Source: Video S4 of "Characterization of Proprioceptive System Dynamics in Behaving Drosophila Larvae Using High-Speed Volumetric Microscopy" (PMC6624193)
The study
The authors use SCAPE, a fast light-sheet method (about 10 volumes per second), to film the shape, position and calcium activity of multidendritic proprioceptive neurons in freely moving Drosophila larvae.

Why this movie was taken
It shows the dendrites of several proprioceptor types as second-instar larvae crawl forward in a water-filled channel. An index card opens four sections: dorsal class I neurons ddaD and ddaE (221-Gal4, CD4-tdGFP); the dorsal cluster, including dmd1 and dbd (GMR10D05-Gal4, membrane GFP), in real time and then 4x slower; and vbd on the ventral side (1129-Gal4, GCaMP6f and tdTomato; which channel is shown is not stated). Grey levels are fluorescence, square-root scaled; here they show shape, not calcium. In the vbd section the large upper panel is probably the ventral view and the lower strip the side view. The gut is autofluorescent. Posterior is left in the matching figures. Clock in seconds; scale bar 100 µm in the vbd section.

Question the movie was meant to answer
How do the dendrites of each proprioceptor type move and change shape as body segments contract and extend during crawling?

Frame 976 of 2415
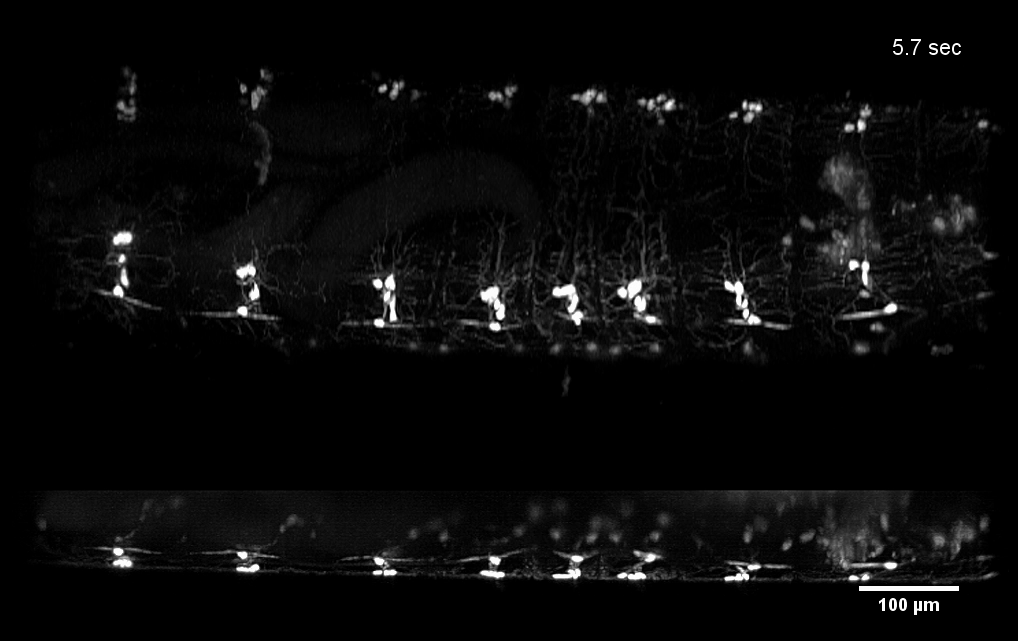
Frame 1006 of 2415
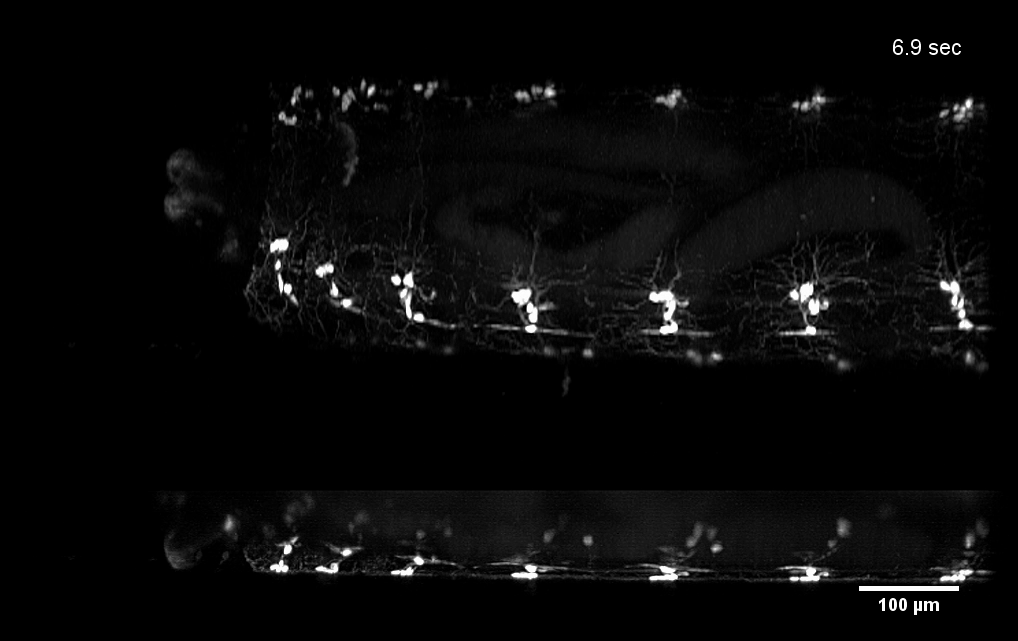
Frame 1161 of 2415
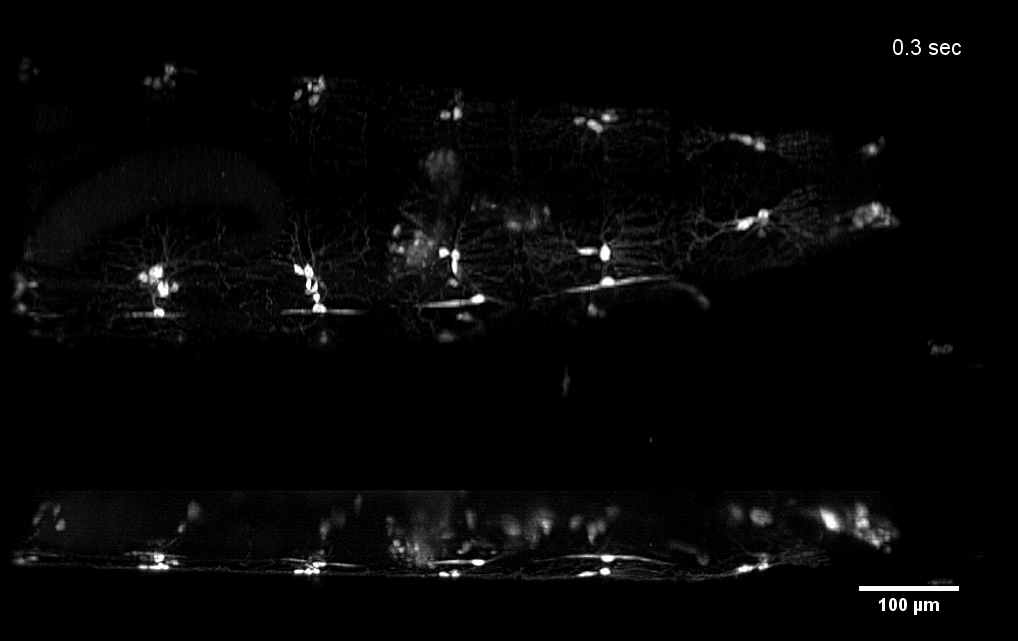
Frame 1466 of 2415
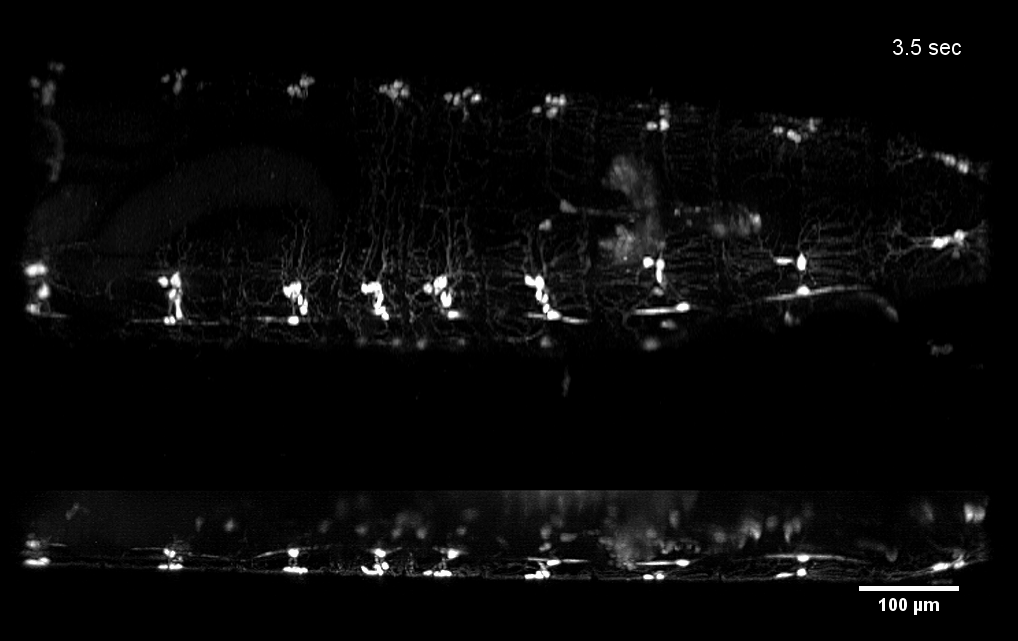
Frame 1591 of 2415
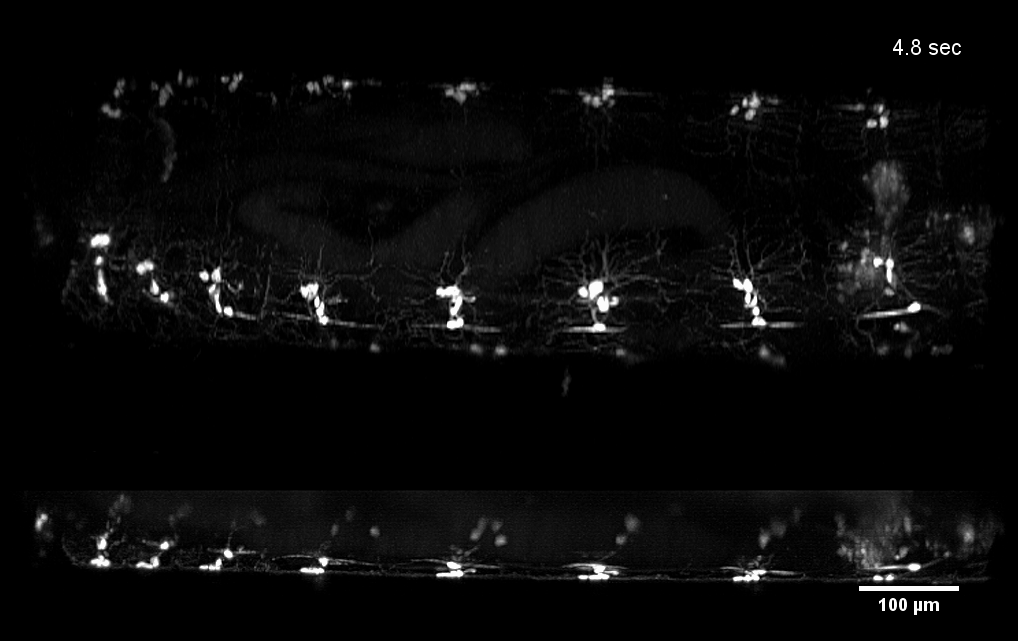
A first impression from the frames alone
Dbd slides headward relative to the overlying class I cell bodies while its segment is squeezed. Seen: in the mid-body cluster with a broad, star-like group of cell bodies, dbd sits almost level with the class I cells along the body axis when the segment is extended (frames 1378, 1515, 1584). It sits clearly toward the head when the segment is squeezed (1447, 1466). By eye the shift is roughly 10-20 µm and reverses. Other squeezed clusters lean the same way (965, 1653), although resting geometry differs between clusters. Established: class I arbors lie under the epidermis, and dbd lies further inside. Inference: the muscle-side layer shears against the skin during each contraction. This would be an input separate from shortening and from the depth change in the notes, and it would have a direction, so it could differ between forward and backward waves. The alternative is rotation of the whole cluster in an oblique projection.

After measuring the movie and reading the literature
Inner stretch sensor slides under skin each stride
In two forward-crawling fly larvae, the cell body of an inner stretch-sensing neuron (dbd) slid forward relative to its skin-linked neighbours as each squeeze wave arrived, and then backward past its resting place as the wave left, except in two front clusters of one larva, where only the backward slide was clear.

Each dorsal cluster holds class I neurons, whose arbors lie under the epidermis, and dbd, a bipolar neuron on an inner strand. The first reader saw dbd shift headward while the segment is squeezed. The shift is real, but it is half of a cycle, and it is not seen in every segment.

In mid and posterior clusters of one larva, 11 of 11 complete strides show dbd 9-21 µm headward of rest as the wave arrives and 5-11.5 µm tailward as it leaves. In the two anterior clusters, 3 of 3 strides show only the tailward part, and it is large. In the star-shaped cluster the lead peaks before maximal squeeze. A second larva, in Video S5, repeats the full cycle in 2 of 2 complete strides of one cluster.

Is the cluster merely turning? A labelled neighbour at dbd's lateral level stays within 3 px of its place in 29 of 32 frames in one cluster and 53 of 63 in another, and in the second dbd visibly passes it both ways. The same template test failed in a third cluster, 14 of 29 frames, and two clusters have no such neighbour. Tilt of the class I row reaches 10-12 degrees, enough for about 2-3 µm. Scan timing allows 2-4 µm. A simple time lead cannot produce the tailward phase.

The offset follows the position of the neighbouring class I cells relative to the cluster's own, with r = 0.95 in the star-shaped cluster and 0.66-0.76 in three others, and 0.70 over one wave in the second larva. Shifted-time controls fall below these values in three clusters; in one, 3% reach it. In three clusters the shortening of one side alone predicts the offset about as well. So "dbd averages the squeeze of neighbouring segments" is well supported in one cluster and only suggested elsewhere.

What is seen is a slide of dbd relative to class I cells and, in two clusters, to a neighbour at its own level. That it reflects shear between inner and outer layers is inferred; no muscle or cuticle is labelled, and no backward crawling was found. Sensory use is untested.

Figure 3E' of the paper shows the displacement without comment, and the text describes a similar path for the dmd1 dendrite. For dbd I found only folding and calcium, and searches found no report of this slide in openly licensed papers. It is a new, measured case of the inner motion already described for dmd1.

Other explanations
(1) In-plane rotation of the cluster, or the wave reaching lateral and dorsal skin at different times: about 8%. Against: the ungated static cell in A2 (29 of 32 frames) and B (53 of 63), and the visible passing in B. For: the template test failed in D, there is no such cell in C or E, and its layer is unknown.
(2) Pitch in an oblique projection: about 3% as sole cause, but it may add a little. Tilt changes of up to about 11-12 degrees across a gap of 10-15 µm give roughly 2-3 µm, well below 9-21 µm.
(3) Volume scan time skew: about 2%. The sheet sweeps across the body (Methods); 38 µm of lateral gap is about 0.15 of a volume, at most 2-4 µm at speeds near the lead. The lead starts before class I moves.
(4) Pure time lead of dbd: rejected as the whole story, since it cannot give the tailward phase; speed r = 0.26 in C and 0.35 in the second animal.
(5) Identity swaps or merged blobs: a real problem for tracking at rest in A2, B and D, but not the cause, since dbd is isolated in C (3 of 3 strides) and sits on its visible dendrite in Video S5.
(6) Muscle pull, strand tension, or fluid and gut push: cannot be told apart.

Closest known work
PMC6624193 (opened): nearest. Same: clusters, and the forward, deeper, backward order, described for the dmd1 dendrite and visible but unremarked for dbd in Figure 3E'. New here: it applies to the dbd cell body, it is measured, it overshoots tailward, it differs in the anterior clusters, and it follows neighbouring segments.
PMC4506125 (opened, keyword passages): dbd is a stretch receptor whose two dendrites span the segment parallel to the major horizontal muscles. No crawling or slide relative to skin in the passages read.
PMC9199175 (opened, keyword search gave no match): larval crawling mechanics.
PMC11265794 (opened, keyword passages): substrate forces; no inner-layer movement there.
PMC11418168 (abstract only): chordotonal organ driven by apodeme pulls.
Visceral pistoning in crawling insects is remembered, not retrieved, so only a lead.

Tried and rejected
The first dbd tracker removed merged peaks wrongly in B, and a Viterbi tracker locked onto the static neighbour in A2, B and part of C; both were discarded after overlay, and a check is used, with only C timings and inter-cell distances from a check. The B regression in a check used a non-adjacent neighbour; A2 was added. The static-cell SD of 1.1-1.3 µm was limited by its own gate and is replaced by the ungated test, which failed in D. "Class I row stays flat" was too strong: tilt reaches 10-12 degrees in A2 and B. The depth-gap doubling seen in one stride is not typical of the medians. S5 frames 607-613 are misplaced and not used. S5 sizes stay in pixels because its bar length was not confirmed. The real-time section is the same recording and not counted as a repeat.

